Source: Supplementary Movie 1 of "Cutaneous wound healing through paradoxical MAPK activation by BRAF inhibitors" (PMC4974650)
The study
The authors test what vemurafenib, a BRAF inhibitor used against melanoma, does to skin cells with normal BRAF and to skin wounds, using cultured adult human epidermal keratinocytes (HEKa) and mouse wound models.

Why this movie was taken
It is the control recording of the scratch assay, in saline and DMSO without vemurafenib; a companion movie shows cells with the drug. HEKa cells were grown as a monolayer in a 96-well plate, scratched with a pin tool, washed, and filmed by an automated microscope inside an incubator (IncuCyte). Single panel, greyscale transmitted-light images, no fluorescent marker mentioned. The cell-free vertical band in the first frame is the scratch. The printed clock runs from day 0, 0:00 to day 1, 0:00 (24 h); with about 25 distinct frames the interval is probably about 1 h (inferred). Scale bar 300 µm. The treatment is not printed in the frames; it is taken from the caption and file order.

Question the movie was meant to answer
What do the keratinocytes and the scratched area do over time without the drug?

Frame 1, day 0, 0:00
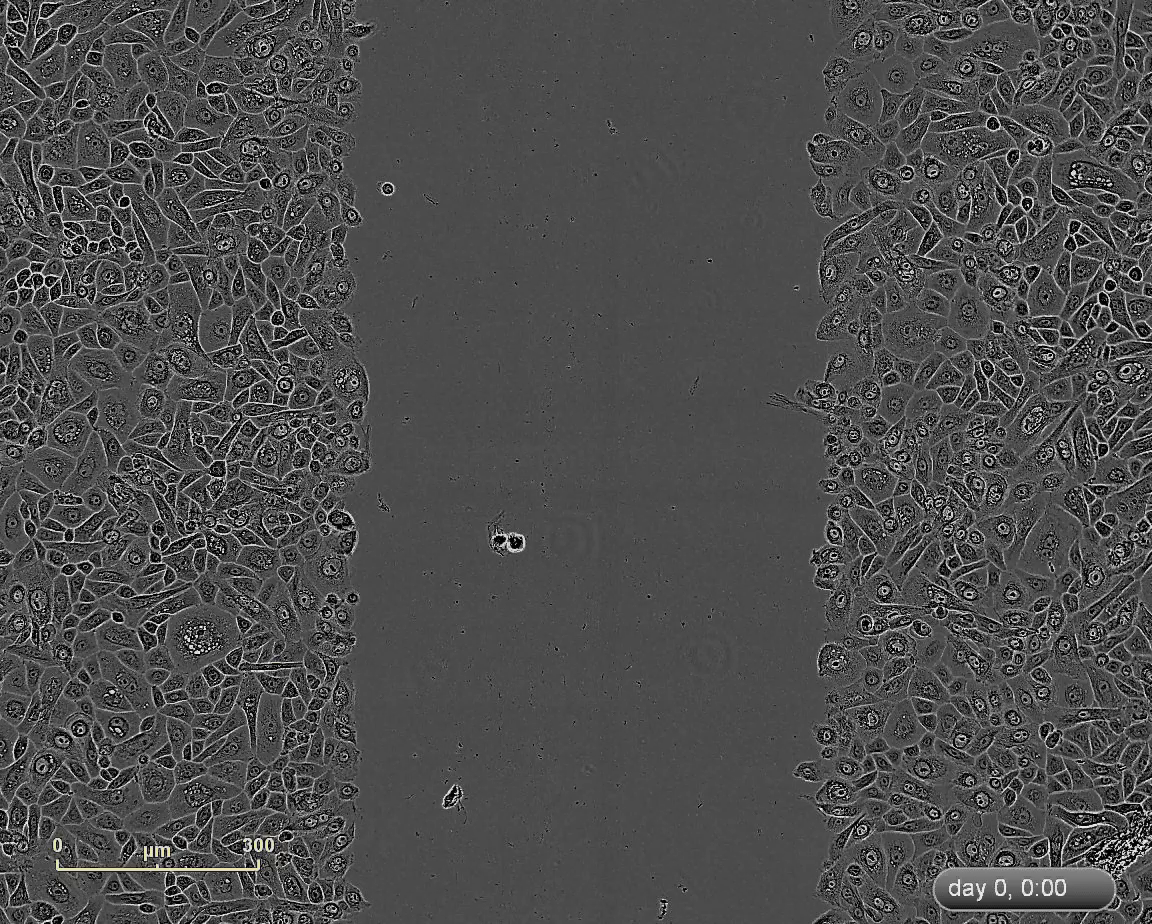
Human epidermal keratinocytes form the skin's barrier layer, and here they grow as a sheet joined by cell-cell contacts and anchored to the plastic through integrins. In other wounded keratinocyte cultures, losing neighbours on one side, together with signals released by damaged cells, activates EGFR and the RAS-RAF-MEK-ERK cascade. Rac-driven actin then pushes lamellipodia into the free space, and followers are drawn along through their junctions. This drug-free control shows how fast that response closes a gap when normal BRAF signalling is left alone; vemurafenib, which can paradoxically raise ERK activity in BRAF-normal cells, is tested against it.

At time zero the sheet has just been cut and has barely begun to respond. The two margins stand roughly 700 µm apart, nearly straight, and the ground between is bare apart from a few rounded cells or remnants left by the scratch. Most edge cells are compact and blunt, with only a few showing a thin, smooth rim, so they have not yet clearly polarised toward the gap. Behind them the sheet is close to confluent but mixed: small, tightly packed polygonal cells, probably the more proliferative ones, lie among large, flat, granular or vacuolated cells that are probably differentiating or senescent.

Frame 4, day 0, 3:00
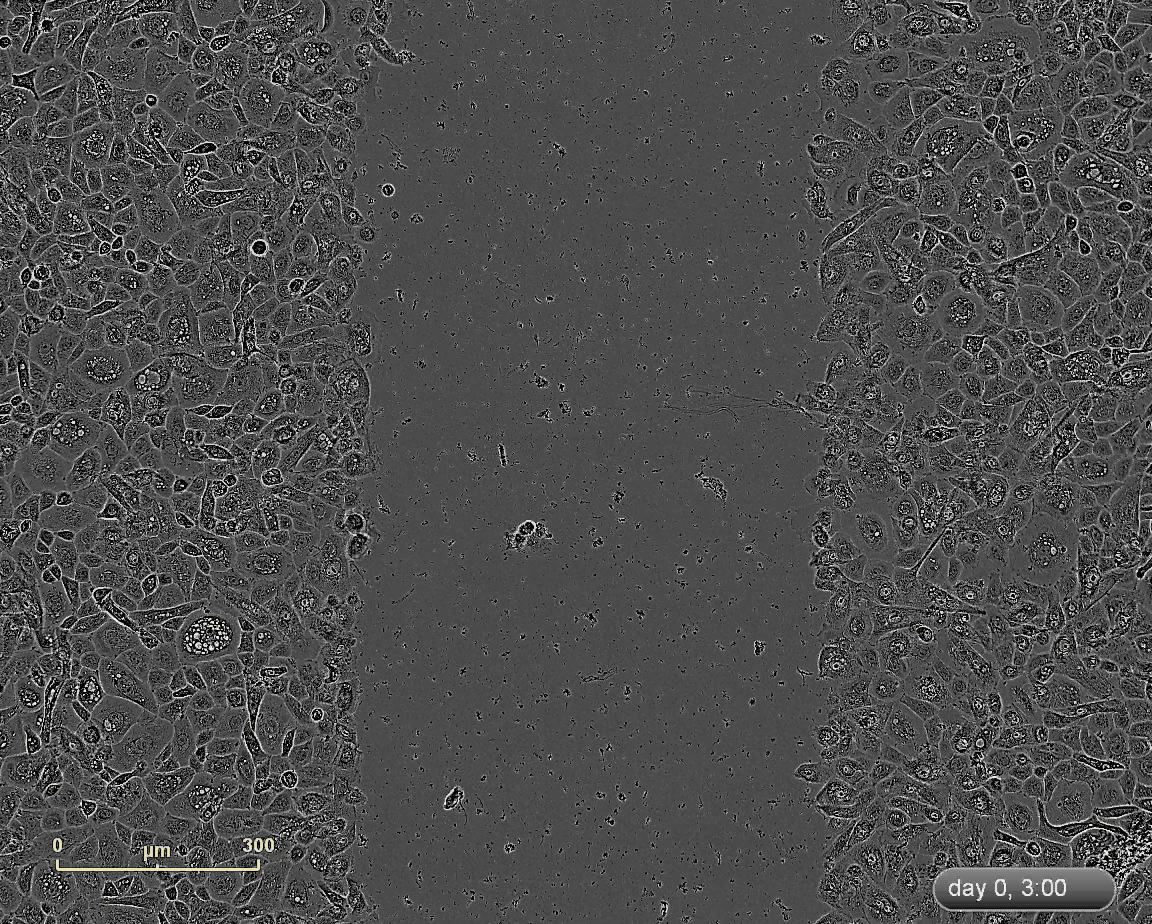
The sheet is still in a lag phase: after three hours the margins have hardly advanced, and the gap remains close to 700 µm wide. Most edge cells stay compact, without broad lamellipodia, so they have not begun sustained forward movement. In other scratched human keratinocytes, EGFR at the margin is phosphorylated within minutes and ERK becomes active there (PMC5358334), so signalling is probably not what takes the time. Nor can rebuilding actin need this long in every case: in the drug-treated companion culture of the same cell type, one margin is already well advanced by three hours. Tight anchorage, damage to the margin or poor conditions in this well could each hold these cells back.

Behind the edge, the cells are not idle. They change shape and shift against their neighbours without a clear common direction, and many look more granular. Several large cells develop more prominent vacuoles, most clearly one on the left whose vacuoles come to crowd its centre. Fluid uptake, lysosomal swelling or stress after the scratch and wash could explain this, with focus perhaps adding to the contrast. The specks in the gap have risen roughly tenfold since the start and are probably settling debris or precipitate, not migrating cells; cells may be taking some of it up.

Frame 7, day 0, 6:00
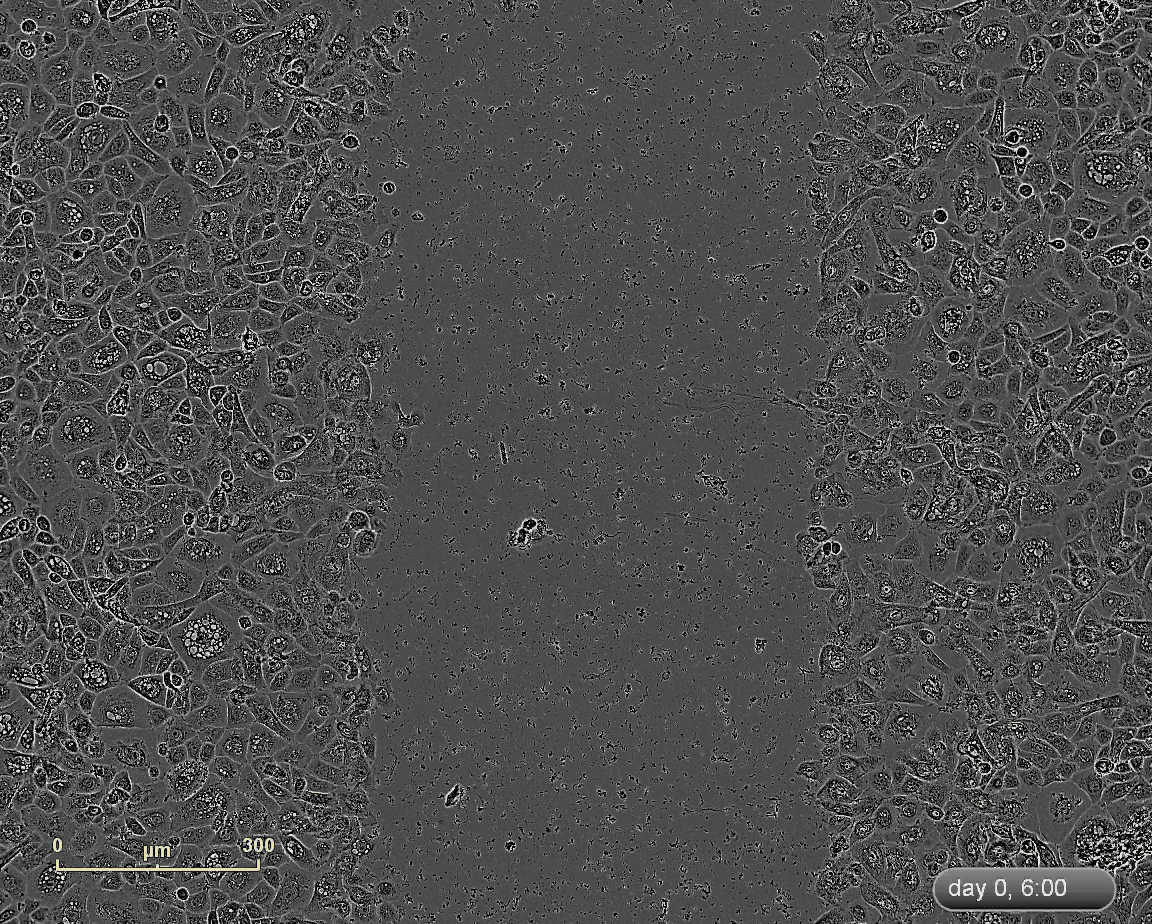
The sheet is starting to leave its lag phase, unevenly and more on one side. Along the left margin, cells spread into the gap and the once straight edge turns ragged. Near its middle, a few cells move out ahead of their neighbours, the furthest by roughly 50 µm, while other stretches gain little. The right margin has barely moved, so most of the gap is still about 650 µm wide.

The advancing cells look flat, with faint outlines, as expected if Rac-driven spreading and new integrin contacts are now overtaking anchorage; the actin itself is not visible. Individual cells going first suggests that leaders are emerging before the sheet pulls together, though some could simply be loosely attached after the scratch.

Behind the edge, small, slender cells keep sliding between neighbours without a shared direction. The large vacuolated cell stays put and remains swollen for hours, so its vacuoles are not a brief response to the wash. The accumulating specks probably remain debris.

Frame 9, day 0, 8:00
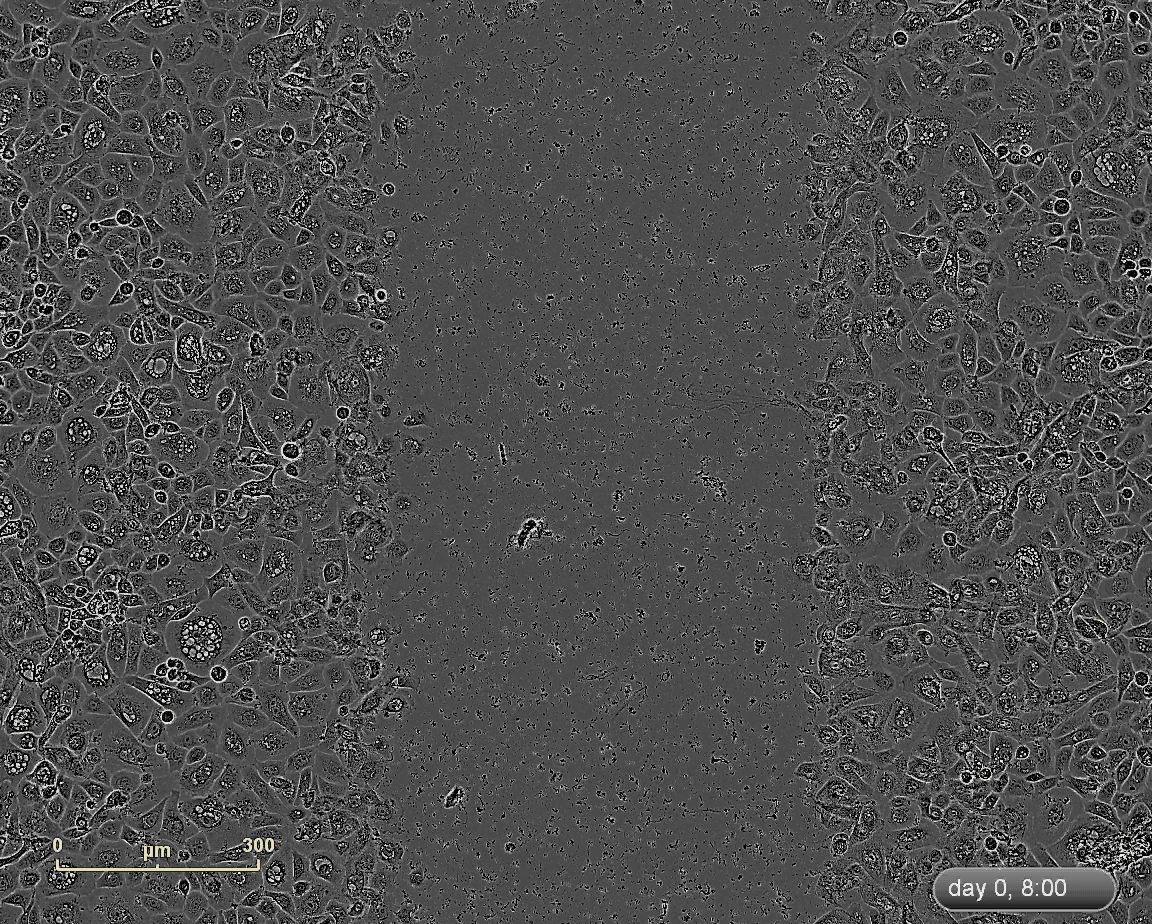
The left half of the sheet has moved from a few scattered scouts to a broader advance, while the right half still lags. Along much of the left margin, flat cells gain roughly 20–40 µm in two hours, narrowing the gap to about 600 µm. Near the middle, two small cells stay ahead of the rest, with bare plastic partly separating them from the edge. They have therefore loosened contact with neighbours, and whether they pull followers or simply crawl alone is not yet clear. Stretches without such scouts also advance, so spreading is probably a general response of edge cells to free space.

Behind the margin, small cells keep changing neighbours, and several have become round and bright. Some may be entering mitosis, but loosening or dying cells look similar, and no division can be confirmed. In the large vacuolated cell, the vacuoles look larger and more distinct, consistent with swelling or fusion, while the cell itself stays in place and does not join the migration.

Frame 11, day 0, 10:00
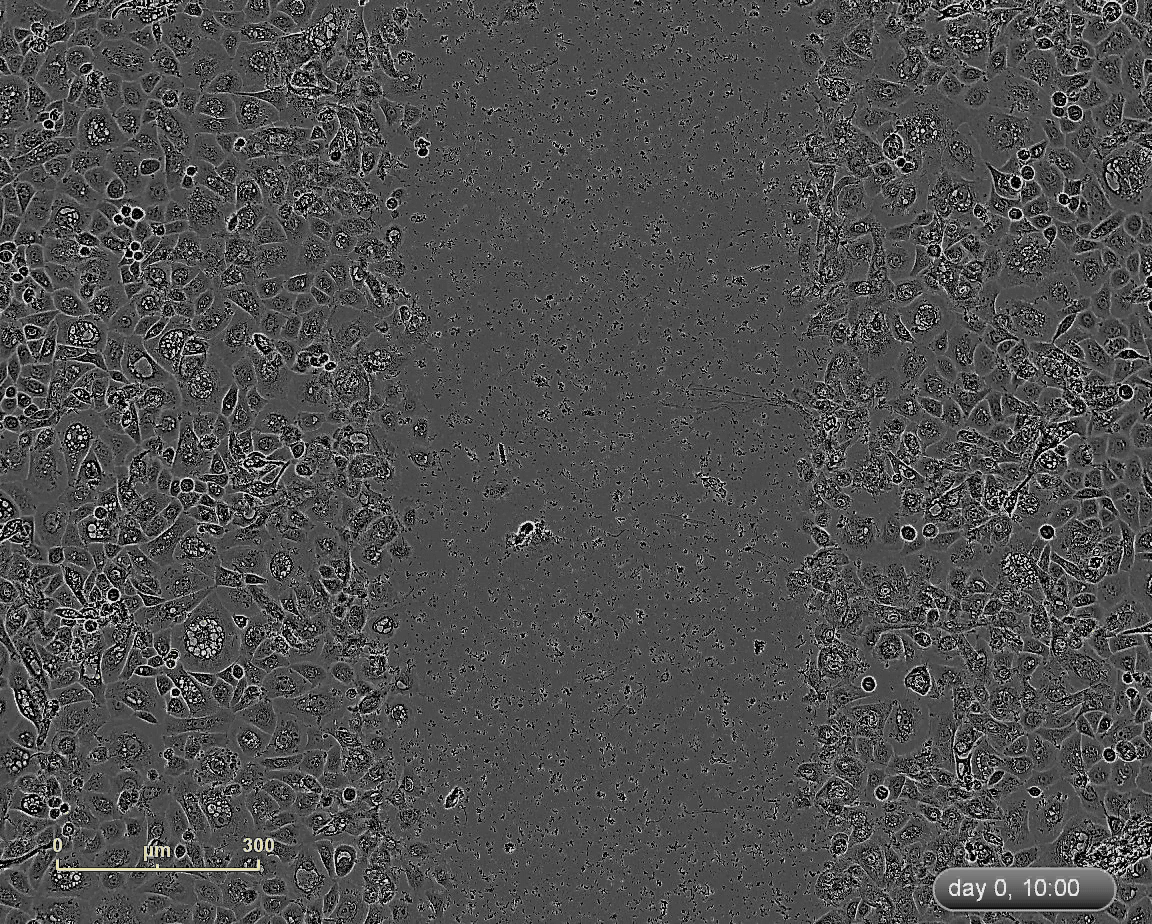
The sheet keeps closing the gap, but slowly and patchily, bringing it to roughly 570 µm. Parts of the left margin push out by up to about 50 µm while others hardly move. The right margin is starting to fray, but gains only about 10–20 µm at most.

Near the middle of the left side, the two scout cells slow, and the edge cells behind them partly catch up. This weakens the idea that scouts pull the sheet: spreading edge cells seem to supply much of the advance, though their traction cannot be seen.

Behind the edge, several rounded cells beside the large vacuolated cell disperse or flatten, so at least some rounding is temporary. Close round pairs elsewhere, including one ahead of the left margin, could be recent daughters or loosely attached cells. The vacuolated cell remains in place, but its body spreads into a teardrop and its vacuoles look larger and less regular, probably through swelling or fusion. It is therefore alive and adherent, though not migrating.

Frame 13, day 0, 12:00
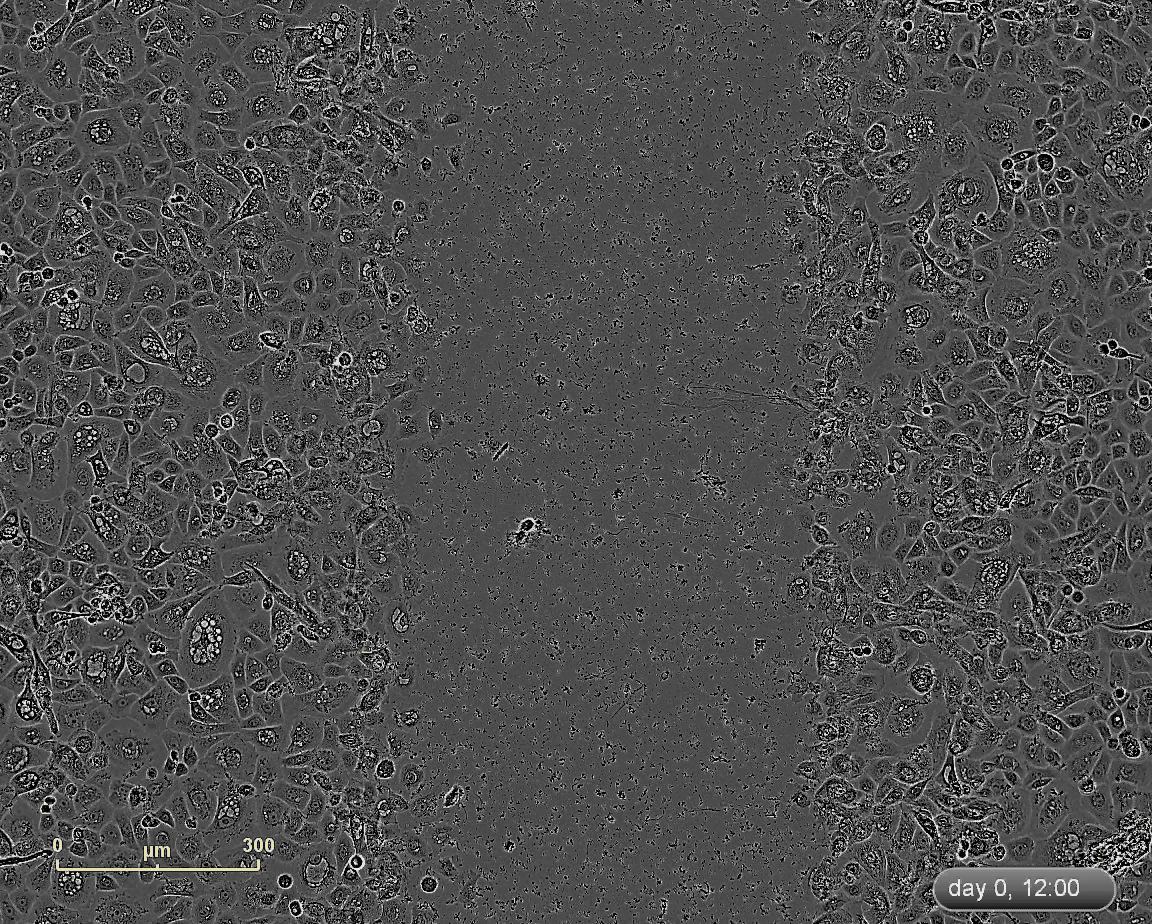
The sheet keeps closing the gap at a modest pace, mostly from the left, narrowing it to roughly 550 µm. One mid-margin scout moves about 20–30 µm farther out while its partner gains less, so scouts have not stalled altogether, though the edge behind them still follows closely. The right margin gains little. Halfway through the day, edge cells still crawl out piecemeal rather than as a coordinated front, probably because their junctions and traction are poorly aligned.

The round pair ahead of the upper left margin is replaced by two flatter cells about 40 µm apart. This favours recent daughters that re-spread, although mitosis itself was not caught.

In the stationary vacuolated cell, the vacuole cluster lengthens and some vacuoles enlarge, again consistent with fusion or swelling. Slender cells stretch past it, while a tight cluster of bright, round bodies forms farther from the wound; these may be blebs of dying cells or several loosening cells, and the images cannot separate the two.

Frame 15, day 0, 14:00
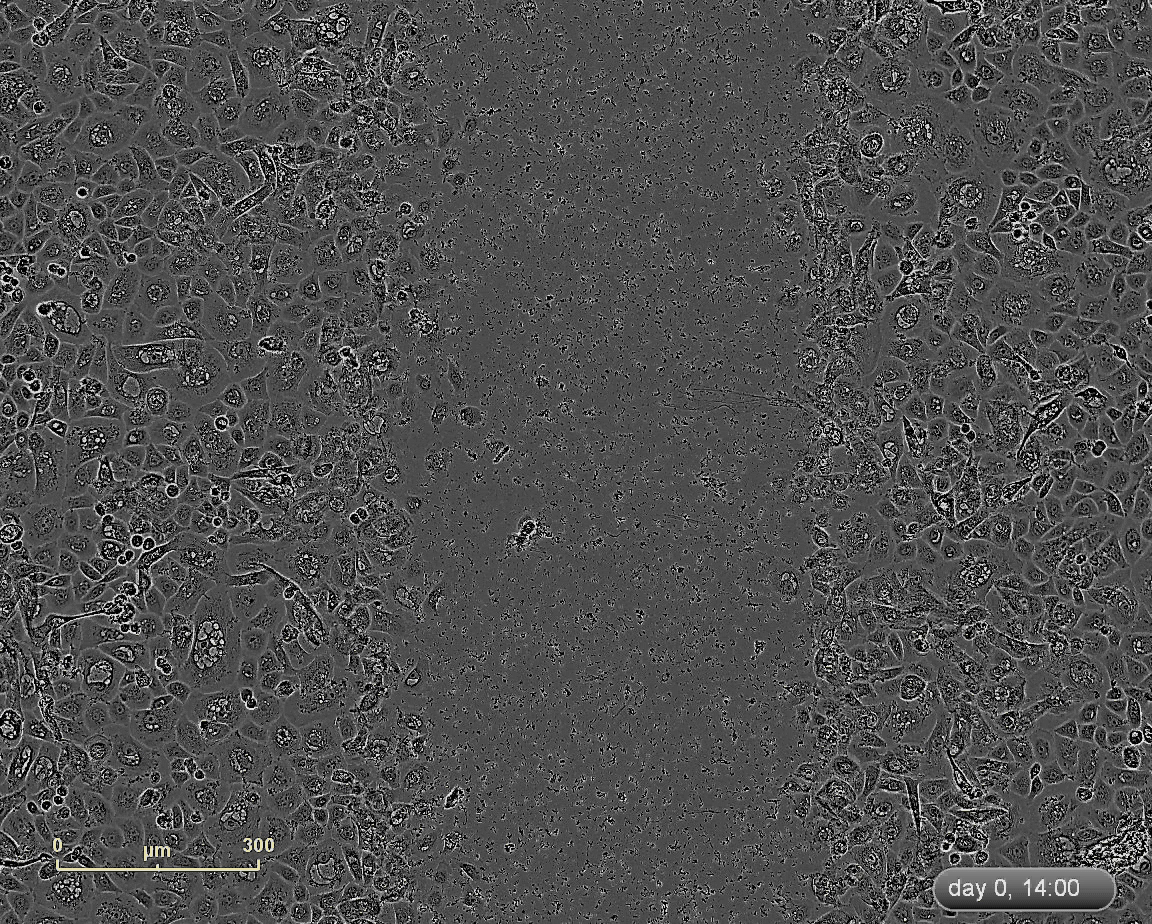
The sheet keeps creeping forward mostly from the left, and the gap is now roughly 530 µm. The mid-margin scout moves about another 50 µm, widening its lead, while most of the edge behind gains much less. So individual cells can crawl well, and the slow closure probably reflects weak coordination or tight anchorage in the followers. The right margin gains at most about 20 µm, where single cells edge out.

Behind the left margin, the frames give the best evidence so far for division: a small cell rounds up and about an hour later a touching round pair sits in its place. Proliferation may therefore add cells, although so far migration accounts for most of the closure.

The bright cluster noted earlier loosens into separate round bodies beside a slender cell, favouring several loosely attached cells, though some may be dying. In another vacuolated cell farther back, many small vacuoles give way to fewer, larger ones, probably by fusion, while the large stationary cell stays put.

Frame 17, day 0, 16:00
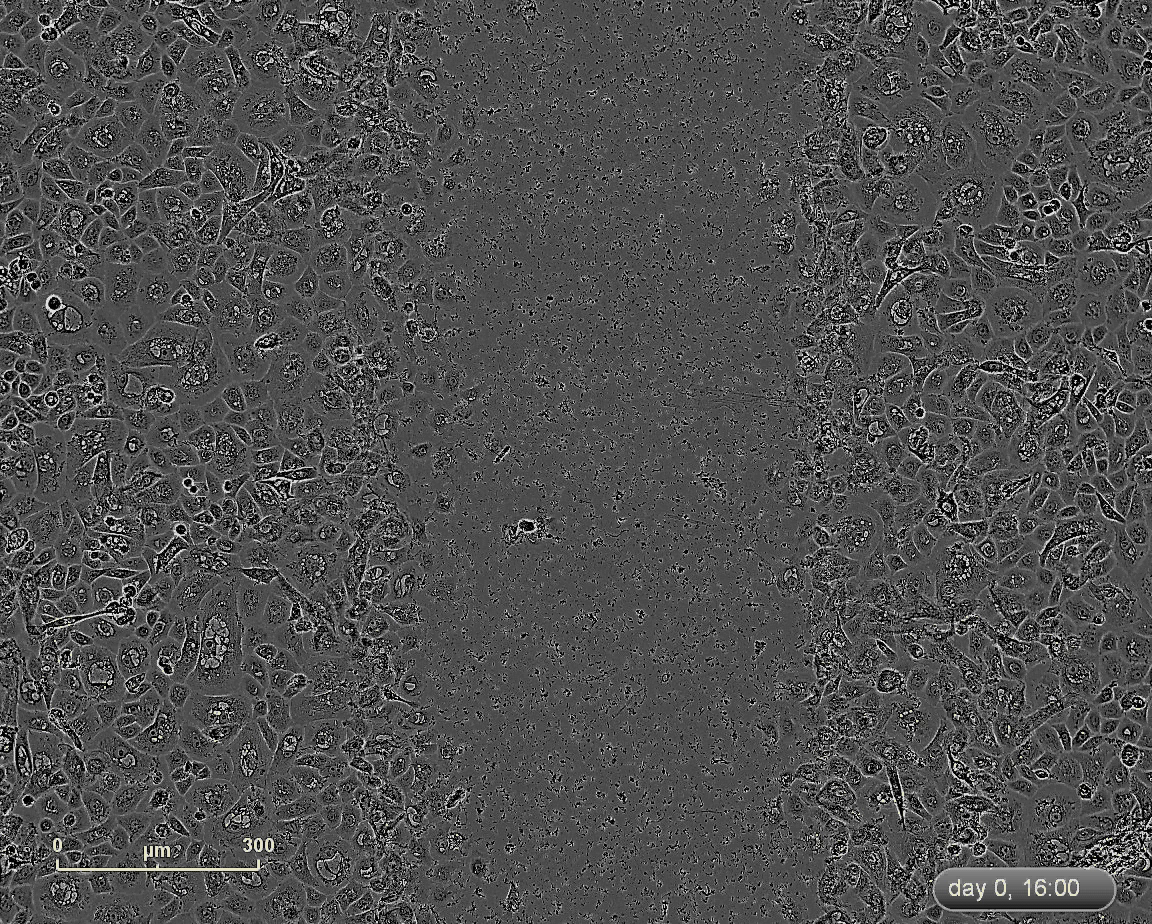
The sheet keeps migrating at its slow pace, without a real pause: the gap narrows by roughly 20–30 µm in two hours, to about 510 µm, still mostly from the left. The mid-margin scout probably divides out ahead of the sheet. At 14:00 it is a compact cell with a bright rim; at 15:00 two small cells lie side by side in its place, with its former partner just behind. At 16:00 a cell of this group still sits as far out as the scout did, so the outpost is held although it gains no more ground. A keratinocyte can therefore apparently both crawl and proliferate once free of the sheet, but its lead has not yet visibly drawn the edge up to it. The right margin still advances by only about 10–20 µm at most, through single cells.

Behind the left margin, another cell that was round at 14:00 becomes a touching pair at 15:00, adding to the evidence for division. Many other round cells and pairs seen at 14:00 are gone by 16:00, replaced by flatter neighbours. Re-spreading, some of it by daughters, fits best, although lost dead cells could contribute. The bright cluster beside the slender cell tightens again into fewer bodies, weakening the idea that it was dispersing.

The large vacuolated cell stays in place while its vacuole cluster lengthens parallel to the wound, perhaps squeezed by neighbours.

